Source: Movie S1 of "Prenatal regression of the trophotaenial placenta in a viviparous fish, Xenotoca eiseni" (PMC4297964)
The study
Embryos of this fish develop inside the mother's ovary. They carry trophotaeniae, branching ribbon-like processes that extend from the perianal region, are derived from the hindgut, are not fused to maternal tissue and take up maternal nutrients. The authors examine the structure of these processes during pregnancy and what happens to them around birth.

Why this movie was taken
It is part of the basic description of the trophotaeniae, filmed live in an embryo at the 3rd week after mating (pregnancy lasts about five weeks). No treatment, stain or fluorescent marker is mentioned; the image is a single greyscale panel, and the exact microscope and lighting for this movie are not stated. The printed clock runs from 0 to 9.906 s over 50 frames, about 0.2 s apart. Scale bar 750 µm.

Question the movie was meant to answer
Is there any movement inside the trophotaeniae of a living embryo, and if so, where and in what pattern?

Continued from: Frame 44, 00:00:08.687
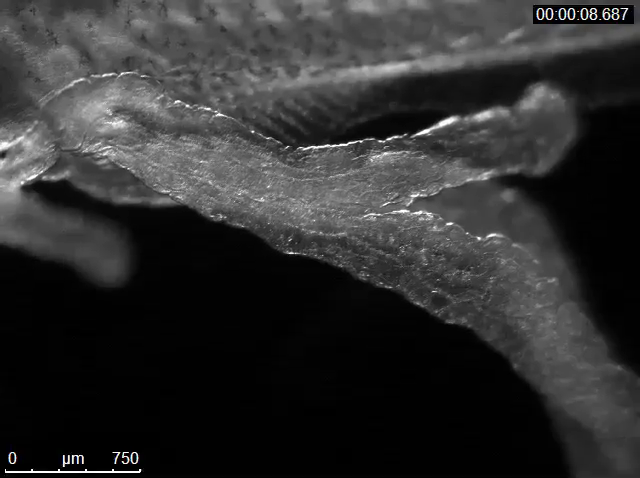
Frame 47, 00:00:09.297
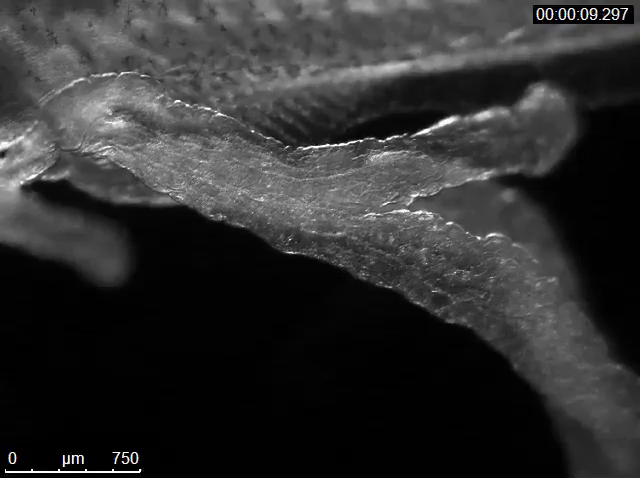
Blood probably continues to run through the trophotaenia, while body and ribbon make one more small there-and-back movement. At 9.078 s the trunk skin, the base and the fork shift by 2 to 3 µm toward the ribbon's free side, and all return by 9.297 s. This is much smaller than the nudges near 3.0 and 7.9 s, and neither branch narrows. With the shifts at 7.890 and 8.484 s, it makes three about 0.6 s apart, each shared by the trunk. A repeated body movement is possible, but three events sampled every 0.2 s cannot identify a source.

In the stem just beyond the attachment, lengthwise lines keep changing about four times as much as their flanks, and in the longer branch the pattern along one line steps toward the body. The darker strip along the stem's trunk-facing margin changes less, perhaps because its vessels are shaded or out of focus. With no visible pause, sustained perfusion remains the likeliest reading; no heartbeat-linked pulse can be read from the flow.

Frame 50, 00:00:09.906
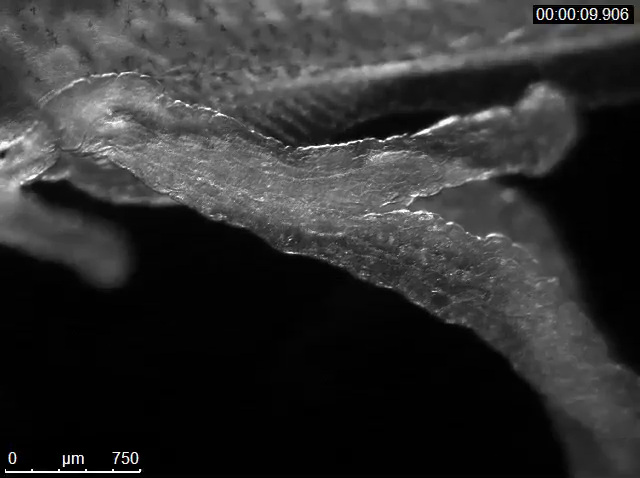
The trophotaenia ends the recording mechanically quiet, with blood probably still moving through its core. Over these last 0.6 s the epithelium, the fork and both branches stay in register, while narrow lines in the stem and branches keep changing, and in the longer branch spots again step toward the body at about 0.1 mm/s.

Across the ten seconds, movement inside the ribbon kept to the same lines, some 17 to 25 µm wide, running lengthwise through the stem into both branches and crossing one another in the longer one. One line from mid-stem into the longer branch carried its pattern outward at about 0.4 mm/s; neighbouring lines in that branch carried theirs toward the body, at about 0.1 and perhaps 0.5 mm/s. Blood circulating through separate supplying and draining vessels, driven by the embryo's heart, is the best explanation. The ribbon itself showed only small swings shared with the trunk, a slow sag of about 10 µm and no travelling constriction. Unlabelled cells, the turning point between outward and return paths, and any pulse remain unresolved.

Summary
The trophotaeniae are hindgut outgrowths that expose a broad, folded epithelium to ovarian fluid. In this species the ribbon has a single enterocyte-like epithelial layer over blood vessels and connective tissue, and it takes up maternal protein [PMC8278012]. Because the ribbons are not fused to the mother, the embryo's own circulation must carry that material through the attachment.

Throughout the 9.9 s, brightness inside the ribbon changed along narrow lengthwise lines, two to five times more than in the tissue beside them, while the skin stayed steady. At 3.031 s and 7.890 s the fork swung 8 to 9 µm away from the trunk and mostly sprang back within 0.2 s; the trunk moved 3 to 6 µm with it. Smaller trunk shifts followed at 8.484 and 9.078 s. The free ribbon also sagged slowly by about 10 µm over the recording.

No bending or travelling constriction appeared. Blood cells moving through vessels are by far the likeliest cause of the internal change. Two whole-image redraws, at 4.047 and 8.078 s, say nothing about flow.

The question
Yes: something moves inside the trophotaeniae, and its pattern is that of a circulation. It is confined to lines about 17 to 25 µm wide that run lengthwise through the stem and into both branches, keep the same places from start to end, and cross one another in the longer branch. Movement goes both ways. A line from mid-stem into the longer branch runs outward at about 0.4 mm/s; a line within that branch runs toward the body at about 0.1 mm/s; and the line at its root also runs inward, at about 0.4 to 0.5 mm/s, with less certainty. Direction in the curved line into the short branch is unclear. The ribbon is too still for wall contraction to explain this. Blood in separate supplying and draining vessels fits best, although the cells are unlabelled. The bend where outward flow turns back, and any heartbeat-linked pulse, could not be seen at 0.2 s per frame.

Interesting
1. The ribbon's two larger swings, 4.9 s apart, were shared by the trunk and grew toward the free end, and three shifts late in the movie were about 0.6 s apart. The embryo's body may be moving its appendage, or the preparation may have been jolted. I am fairly sure of the shifts but not of their cause. Longer, faster recordings of heart, body and ribbon together, with and without anaesthetic, would test this.

2. Outgoing and returning lines lie close together in the longer branch, and lines to the two branches are already separate in the stem. Each branch may have its own supply and drainage, with neighbouring vessels running in opposite directions. I am confident of the opposite directions, but the arrangement of vessels is a guess. Vessel filling or endothelial staining with serial sections would test it.

3. The longer branch looks darker and more coarsely speckled than the smooth-grained stem, yet its flow lines are the most visible. A dark oval there keeps its contrast and lies beside two crossing lines. The epithelium or its folding may differ regionally, and the oval may be a gap between vessels or a pit. My confidence is low, since lighting or focus could explain both. Electron microscopy and labelled-protein uptake in each branch would test it.

